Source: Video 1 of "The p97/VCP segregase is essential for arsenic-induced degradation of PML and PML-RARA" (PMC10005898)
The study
The authors work on PML, a protein found in discrete spots in the nucleus called PML nuclear bodies. They ask whether the ATPase p97/VCP has a role in what happens to PML when cells are given arsenic, using arsenic, the p97 inhibitor CB-5083, or both.

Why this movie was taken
It is the untreated condition in a set of four (untreated, arsenic, CB-5083, arsenic plus CB-5083). The cells are human U2OS cells with their own PML gene knocked out and YFP-tagged PML isoform V put back. Green is YFP-PML; there is no marker for the nucleus or cell outline. It is a single panel showing a field of several cells, kept at 37°C and 5% CO2 on a widefield DeltaVision microscope. Five z-planes 2 µm apart were taken every 15 min for 6.75 h, deconvolved and shown as maximum projections. No clock is printed. Scale bar 5 µm.

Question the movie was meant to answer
Without any drug, how do the number, size and brightness of the YFP-PML bodies in each cell behave over the recording?

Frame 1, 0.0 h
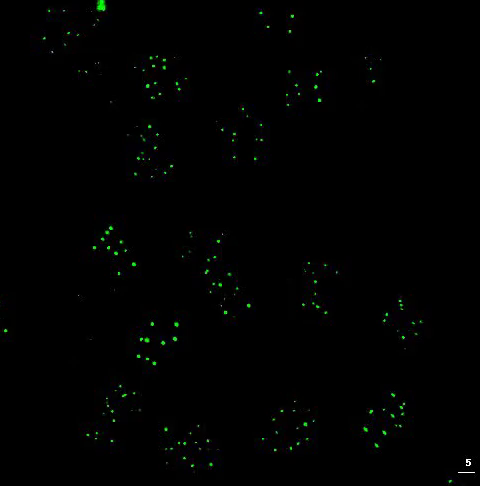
PML nuclear bodies are condensates that PML builds in the nucleus: the protein oligomerises through its N-terminal RBCC motif, and SUMO attached to PML helps recruit partners such as Sp100 and DAXX. Known work shows that bodies persist for hours while exchanging molecules with a dilute nucleoplasmic pool, and isoform V exchanges unusually slowly. Arsenic disturbs this balance: it binds PML cysteines and drives SUMOylation, after which RNF4 ubiquitinates PML and marks it for the proteasome. The study asks whether p97, which uses ATP to unfold proteins and pull them from complexes, is needed in that process. These cells get no drug, so they show how the bodies behave at baseline.

At the start the cells hold YFP-PML V in discrete bodies, so this single isoform, without endogenous PML, is enough to form them. Each cluster of spots, roughly 10–20 µm across, probably marks one nucleus. Most contain several to about twenty bodies, many around 1 µm or smaller. Cells differ: one in the close-up has about nine large, bright bodies, while its neighbour has smaller, dimmer ones, perhaps reflecting expression level or cell-cycle stage. Little signal shows between bodies, suggesting most PML is condensed, though display contrast could hide a diffuse pool.

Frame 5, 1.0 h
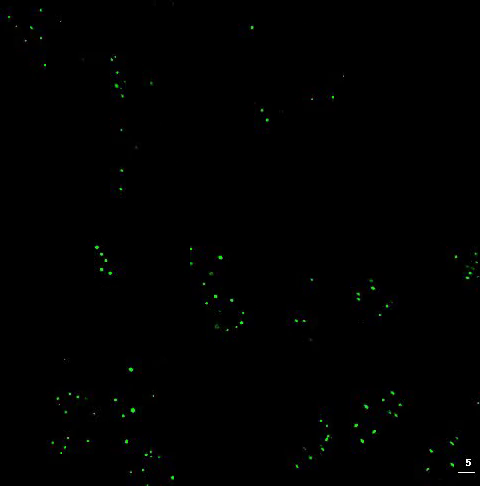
Most cells appear to lose PML bodies over this hour, but the pattern suggests bodies leaving the imaged depth rather than PML turnover. The loss hits many nuclei together and is steepest after 0.5 h; nuclei in the upper half are thinned most, while the lower-right nucleus keeps most of its bodies. The survivors stay compact and bright. Bulk dissolution or degradation without drug would probably dim bodies within each nucleus more evenly. Focal drift, perhaps with cells changing height, could do this because the stack spans only about 8 µm; real loss in some cells can't be excluded.

The nucleus with large bodies moves roughly 15 µm toward its neighbours. Its bodies largely keep their arrangement up to 0.5 h, as expected if they are constrained by surrounding chromatin and carried along. A close pair within it stays separate at 0.5 h, then is replaced by a faint blur, which fits defocus better than fusion. By 1.0 h about four of its nine bodies remain visible, so these counts are a poor baseline for body number.

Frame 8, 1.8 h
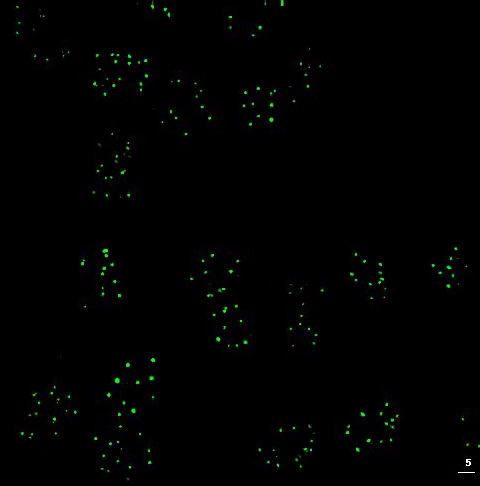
The PML bodies had not been lost: they come back in nearly every nucleus within a single 15-min step, between 1.2 and 1.5 h, after thinning further in the upper cells. Such synchronous return of full-sized bodies is very hard to explain by new assembly, especially for slowly exchanging isoform V, so it strongly supports the earlier reading that nuclei had slipped out of the imaged depth and that focus then recovered. In the nucleus with large bodies, two at its edge are dim blurs at 1.2 h and compact and bright in nearly the same places at 1.5 h. It now shows about ten bodies, close to its original nine.

From 1.5 to 1.8 h most nuclei keep their number and arrangement of bodies, with only small shifts, as expected for stable condensates held among chromatin. One large body becomes rounder and brighter, possibly by merging with a close neighbour, but residual focus change could do the same.

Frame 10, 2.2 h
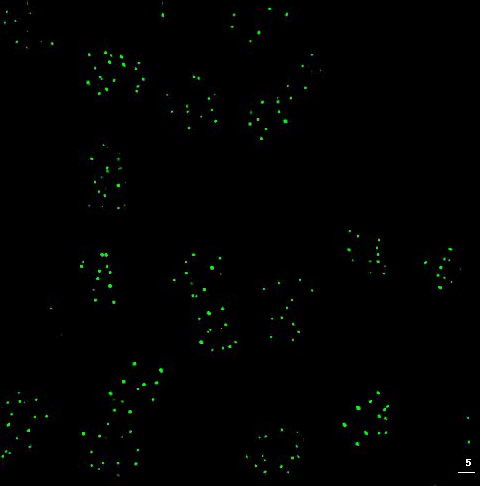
With no drug, the cells hold their PML bodies steadily: most nuclei carry about the same number over these 30 min, and bodies travel with their nucleus rather than dispersing. The lower-left nucleus drifts several micrometres, and most of its bodies dim at 2.0 h then recover together, more like a change of depth than PML turnover.

Individual bodies can still rearrange. In the lower of the two adjoining central nuclei, a close pair at 1.8 h is replaced by one larger body at 2.0 h, still single at 2.2 h while its neighbours keep their places. This probably reflects fusion, which would lower body number without destroying PML, though stacking in depth could look the same. Conversely, an elongated body in the nucleus to the left resolves into two touching bodies, either separating or turning into view.

The largest body in the large-body nucleus shrinks by 2.0 h, weakening my earlier suggestion that it had grown by merging; focus is likelier.

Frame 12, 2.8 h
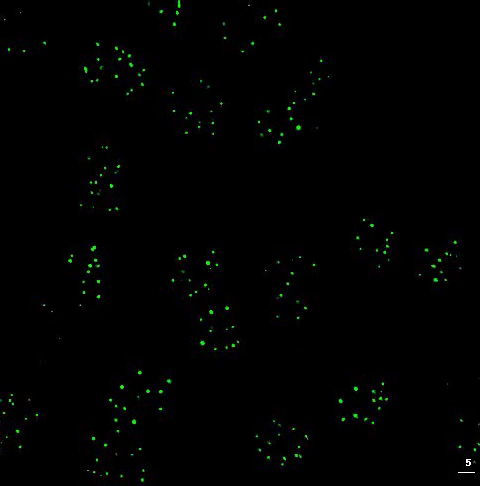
The untreated cells keep their PML bodies while the nuclei move. The central-right nucleus travels about 6 µm and the lower-right one moves a similar distance while apparently turning slightly, yet both carry recognisable sets of roughly a dozen bodies. Chromatin probably holds the bodies in place, so cell migration moves the whole array without changing PML condensation.

Within one nucleus, bodies still shift relative to each other. In the upper of the adjoining central nuclei, a close pair spreads from about 1 to nearly 2 µm apart while two other bodies draw closer. This fits slow, constrained motion, although tilting of the nucleus could contribute.

The larger body in the lower adjoining nucleus remains single, mildly strengthening the case for fusion. The touching pair in the nucleus to the left looks merged at 2.5 h, then double-lobed again at 2.8 h. That favours two bodies in lasting contact changing orientation over the separation suggested earlier, and shows that contact need not lead quickly to fusion.

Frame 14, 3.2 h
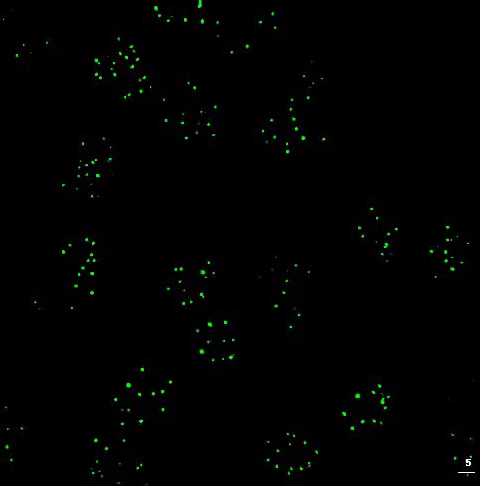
Without drug, the cells still hold their PML, and what changes is mainly how bodies sit relative to one another. In the large-body nucleus all 13 bodies visible at 2.8 h can be followed through to 3.2 h. One brightens while another nearby dims, as a slight tilt in depth would produce, although exchange of PML between bodies can't be excluded.

The touching pair in the nucleus to the left comes apart: two distinct bodies by 3.0 h, roughly 2 µm apart by 3.2 h. This corrects my suggestion of lasting contact; these bodies evidently touched without irreversibly coalescing, or merely overlapped in projection. Slow chromatin movement or nuclear deformation probably separated them.

Conversely, crowded bodies in the lower-right nucleus give way to fewer spots, including one bright, elongated body by 3.2 h. They may have made contact or begun fusing, but that nucleus is also shifting, so overlap is possible. The central-right nucleus shows several fainter bodies, without evidence of general PML loss.

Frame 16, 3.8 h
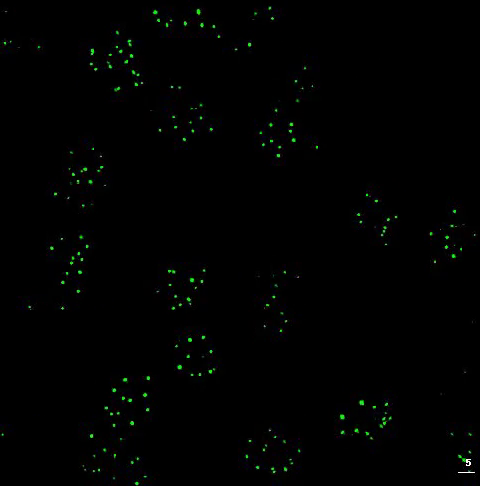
Without drug, the cells keep their PML bodies while the nuclei move and change shape. The lower of the two adjoining nuclei travels about 8 µm and carries almost all its bodies with it, one of them dimming, probably through a change in depth. Nuclei elsewhere move in different directions, which points to cell migration more than stage drift.

In the nucleus to its lower left, at least twelve bodies persist while the array narrows from about 17 to 13 µm. Two inner bodies approach from roughly 4 to 2.3 µm apart yet stay separate. The nucleus is probably reshaping or tilting, bringing bodies closer without making them fuse.

The bright, elongated body in the lower-right nucleus resolves into a chain of small bodies by 3.5 h, still distinct at 3.8 h, so my suggestion of early fusion there now looks wrong: overlap or temporary contact fits better. A lower spot count from crowding alone therefore does not demonstrate PML loss.

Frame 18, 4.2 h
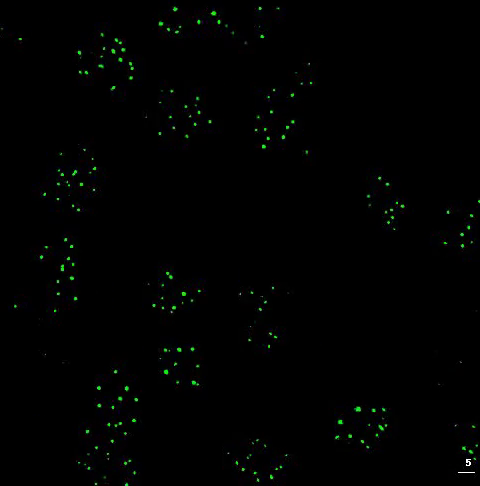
With no drug, the nuclei keep their PML bodies while some appear to rotate. In the large-body nucleus, below and to the left of the adjoining pair, about twelve bodies persist as the array turns roughly 30–45° over 30 min. The upper adjoining nucleus turns by a similar amount in the opposite direction, which rules out simple stage rotation. In other migrating cells, cytoskeletal forces on the nuclear envelope turn the nucleus, and chromatin would probably carry the bodies with it.

The array is not perfectly rigid. The two inner bodies that had approached to about 2.3 µm in the large-body nucleus now lie about 3.3 µm apart, so their closeness was temporary. In the lower-right nucleus, part of the chain again looks like one elongated body, consistent with repeated contact or overlap.

In the lower adjoining nucleus, a neighbouring body converges on the lower-edge cluster, leaving a close pair; fusion, overlap or movement out of depth are all possible.

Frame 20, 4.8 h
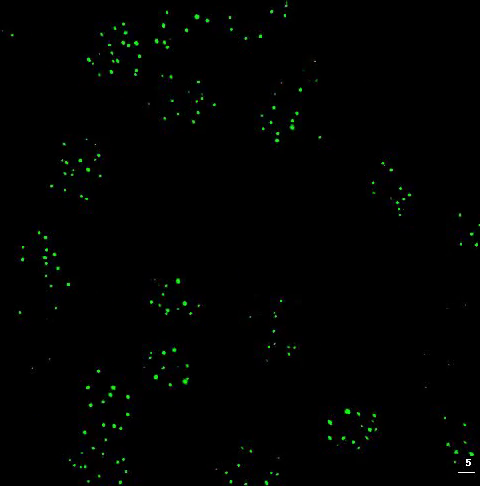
Two bodies in the upper adjoining nucleus now look as if they are fusing. They lie about 1.5 µm apart at 4.2 h, touch as one elongated body at 4.5 h, and form a single larger, brighter body by 4.8 h. That order fits PML condensates coalescing, lowering body number while conserving material, though earlier contacts came apart, so the product must persist to be convincing. In the lower adjoining nucleus, the lower-edge pair reaches only partial contact: the main body looks larger but keeps a small side lobe. In the large-body nucleus, two close neighbours become one from 4.5 h, by fusion or overlap.

Contact is not always followed by merging. In the far-left nucleus, which moves about 5 µm, two touching bodies separate to nearly 2 µm. Chromatin motion or nuclear reshaping probably brings bodies together and pulls them apart. Most nuclei otherwise keep bright, compact bodies, with no general PML loss; the faint central-right ones are probably shifting in depth.

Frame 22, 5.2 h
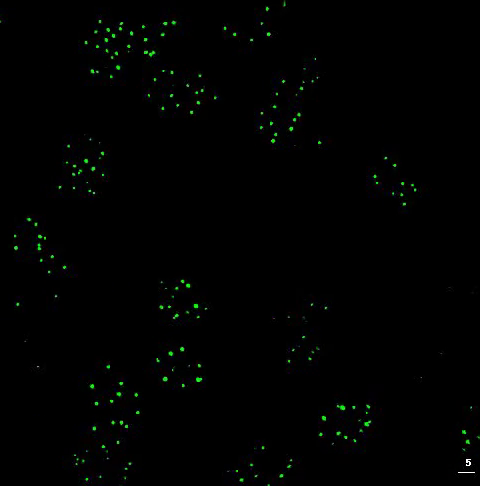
Without drug, the cells continue to hold their PML while contacts between bodies prove reversible. In the upper adjoining nucleus, the large top body resolves into a touching pair at 5.0 h and two bodies about 2 µm apart by 5.2 h. This appears to be the body I thought had formed by fusion, so temporary contact or overlap in depth now fits better. In the lower adjoining nucleus, the lower-edge body looks rounded, then lobed again, so coalescence remains unproven there too.

All twelve bodies in the large-body nucleus persist as it shifts a few micrometres, showing that its PML bodies are stable over this interval. One flares at 5.0 h then dims, more like a change in focus than PML gain and loss. The far-left nucleus moves 4–5 µm with its array, but two inner bodies come into contact. Local chromatin motion or nuclear reshaping probably drives these encounters, while slow exchange of isoform V, known from other work, may help bodies stay separate.

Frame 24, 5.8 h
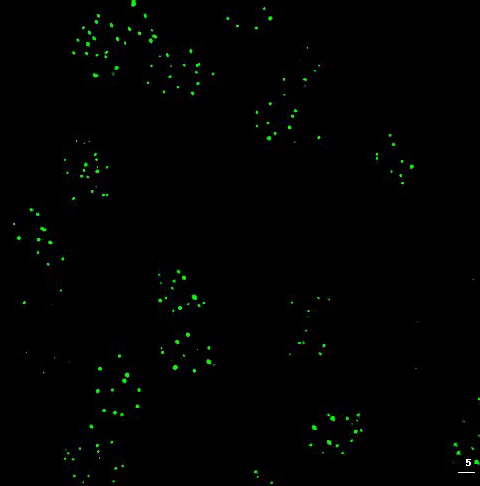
Without drug, the cells keep their PML bodies, and most encounters still end without fusion. All twelve bodies in the large-body nucleus persist. Two of them approach steadily from about 3.3 to 1.8 µm apart yet stay distinct, while a lower pair nearly touches at 5.5 h and then separates. In the upper adjoining nucleus, an elongated body resolves into two about 2 µm apart, and the largest body gains about a third in YFP signal by 5.5 h and holds it at 5.8 h while its small neighbours stay separate. That body may be accumulating PML without merging, or sitting better in focus. In the lower adjoining nucleus, the lower-edge body looks rounder, but a small faint body now lies beside it. The side lobe has probably detached rather than been absorbed.

The far-left nucleus has the best fusion candidate: the touching inner pair becomes one compact body by 5.5 h and stays single at 5.8 h, though overlap remains possible, the more so because its signal at 5.8 h falls below that of the pair. Another pair there comes into contact.

The bottom nucleus shows only about three bodies at 5.8 h, probably because the cell is moving out of the field, since its neighbours' bodies stay bright.

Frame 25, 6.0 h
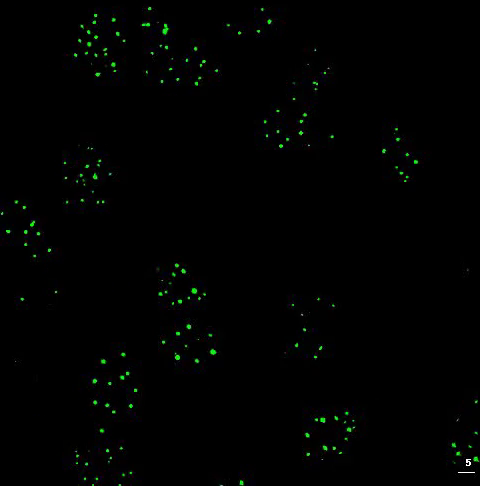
With no drug, the cells keep carrying their PML bodies as intact sets while the nuclei move. The far-left nucleus travels nearly 5 µm with all eleven bodies, its touching pair still in contact and the candidate fused body still single. The large-body nucleus turns roughly 13°, and its two close bodies stay about 2 µm apart. Eleven of its bodies can be followed. The outlying one, probably my twelfth, moves the opposite way with the nucleus below and likely belongs to it.

In the upper adjoining nucleus about fourteen bodies persist, but three on one side dim together, more like tilting in depth than PML breakdown. In the lower adjoining nucleus, the faint body beside a large one is no longer resolved, and a neighbouring small pair appears as one. Renewed contact or overlap is possible, so my suggestion of a detached lobe is weakened. The central-right nucleus shows fewer faint bodies, again probably a depth change.

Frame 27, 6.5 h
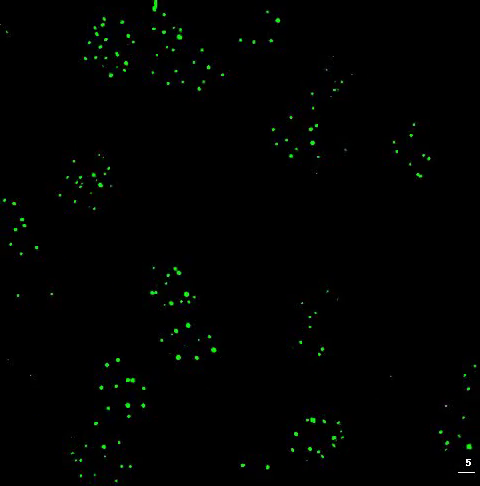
With no drug, the cells still hold their PML bodies near the end of the recording. What changes is how the bodies are arranged. In the large-body nucleus, all eleven bodies persist, but the two uppermost approach steadily from about 6 to 3.6 µm while an inner lower body moves roughly 2.5 µm away from its left neighbour. Rolling or reshaping of the nucleus would explain such coordinated shifts better than free diffusion. Its close pair now touches, still as two bodies.

In the far-left nucleus, the touching pair becomes one body by 6.2 h and stays single at 6.5 h. This is another fusion candidate, though its modest final size leaves overlap possible. That nucleus moves about 3 µm toward the field edge, and its fall from eleven to eight visible bodies is accounted for by this merging plus two bodies that cross the edge, so no PML needs to have been lost.

In the upper adjoining nucleus, an outlying blurred body sharpens again, supporting depth change over PML breakdown.

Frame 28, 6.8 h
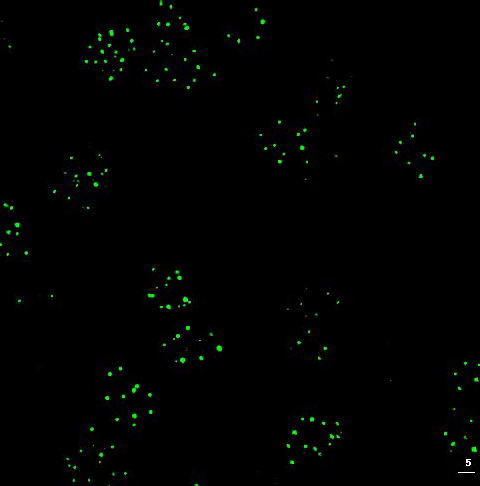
With no drug, the cells end the recording still holding bright, compact PML bodies. The large-body nucleus shifts about 3 µm with all eleven, and the outlying body again moves with the nucleus below, supporting its assignment there. The touching pair pivots by roughly 50° while its neighbours barely turn, so local chromatin motion or tilting can reorient a lasting contact without fusion.

In the far-left nucleus eight bodies persist and none splits, so the fusion candidates survive, though overlap is not excluded. In the lower adjoining nucleus the lower-edge body stays round with no lobe beside it, which fits absorption of the lobe, though loss of a faint body from focus would look the same. A small body now lies about 2 µm from the nucleus's other large body, some 11 µm away. Faint bodies reappear in the central-right nucleus, favouring depth changes over loss.

The bottom nucleus loses its last two bright bodies, perhaps by leaving focus as well as the field. Overall, baseline PML condensates persist for hours with at most occasional fusion, and in several nuclei they have grown: YFP signal in the large-body nucleus is about 40% above its 2.2 h level and roughly doubled in the upper adjoining one. Continued PML supply could explain this, or better depth positioning.

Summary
PML assembles into nuclear condensates, and YFP-PML V alone, without endogenous PML, is enough to form them here. Other work shows that bodies persist while exchanging molecules with the nucleoplasm, slowly for isoform V (PMC2854101). From 0 h most cells carried several to about twenty compact bodies, bigger and brighter in some cells than in others. Between 0.5 and 1.2 h bodies vanished from many nuclei, then returned together by 1.5 h in similar arrangements, so nuclei had most likely left the imaged depth rather than lost PML. The three drug-treated movies of the set show the same early dip and abrupt return, which points to shared focus drift.

From 1.5 to 6.8 h the bodies largely persisted as nuclei migrated, reshaped and rotated (clearest at 3.8–4.2 h). Chromatin probably holds each array in place, and local motion makes neighbours meet. Several contacts reversed (2.8–3.2 h, 4.8–5.2 h). A few pairs became lasting single bodies, as in the far-left nucleus by 5.5 and 6.2 h, possibly by fusion. Meanwhile the bodies in several nuclei slowly grew, and they were largest at 6.8 h.

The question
Without drug, PML bodies persist with roughly stable number, but in many cells they gradually become larger and carry more YFP. Across the field about 200 bodies are resolved at 1.5 h, 190–215 up to 4.8 h and about 170 at 6.8 h; cells leaving, occasional merging and overlap can explain the late fall. The large-body nucleus shows nine bodies at 0 h, about ten at 1.8 h, twelve at 4.2–5.8 h and eleven at 6.8 h, variation that depth and cell assignment could explain. Mean projected area rises from about 0.66 µm² at 1.5 h to nearly 1 µm² at 6.8 h. From 2.2 to 6.8 h summed signal rises about 40% in the large-body nucleus, 50% in the lower adjoining one and twofold in the upper; the central-right nucleus stays flat, as does the far-left one until it nears the field edge, so a field-wide display change is unlikely. Another untreated movie of the paper shows stable numbers with a milder rise in size. Frames from 1.5 h onward, especially 2.2, 4.2, 5.8 and 6.8 h, show this best.

The answer is clear for persistence and partial for the measurements: the 0.5–1.2 h depth problem, overlap in projection, near-saturated display, cells leaving the field and the lack of a nuclear marker prevent exact values, and improving focus may add to the apparent growth. Any role of p97 needs the drug-treated movies.

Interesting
First, bodies often touch and separate again. Slow molecular exchange or a SUMO-rich shell might resist coalescence. I am fairly sure contacts can reverse, but not that bodies truly touch rather than overlap in depth. Fast, finely spaced 3D imaging, comparing isoform V with faster-exchanging isoforms or SUMO-site mutants, would test this.

Second, growth outpaces fusion. The upper adjoining nucleus keeps about twelve or more bodies while their summed signal doubles, and its largest body gains signal while its small neighbours remain. Coarsening alone would conserve the total, so these cells may be adding new PML or drawing on a dilute pool as they progress through interphase. My confidence in the rise is moderate, and low in its cause, since depth affects signal. Full-depth YFP totals with a cell-cycle reporter, blocking translation, and photoconvertible PML would separate supply, transfer and fusion.

Third, two neighbouring nuclei turn in opposite directions, by about 40° and 30°, around 3.8–4.2 h, while close bodies also shift locally. Cytoskeletal forces may rotate nuclei as chromatin moves within them. I am moderately confident of the rotation, less so of its cause. Labelling chromatin and lamina, and disrupting LINC complexes, microtubules or actin, would separate these motions.

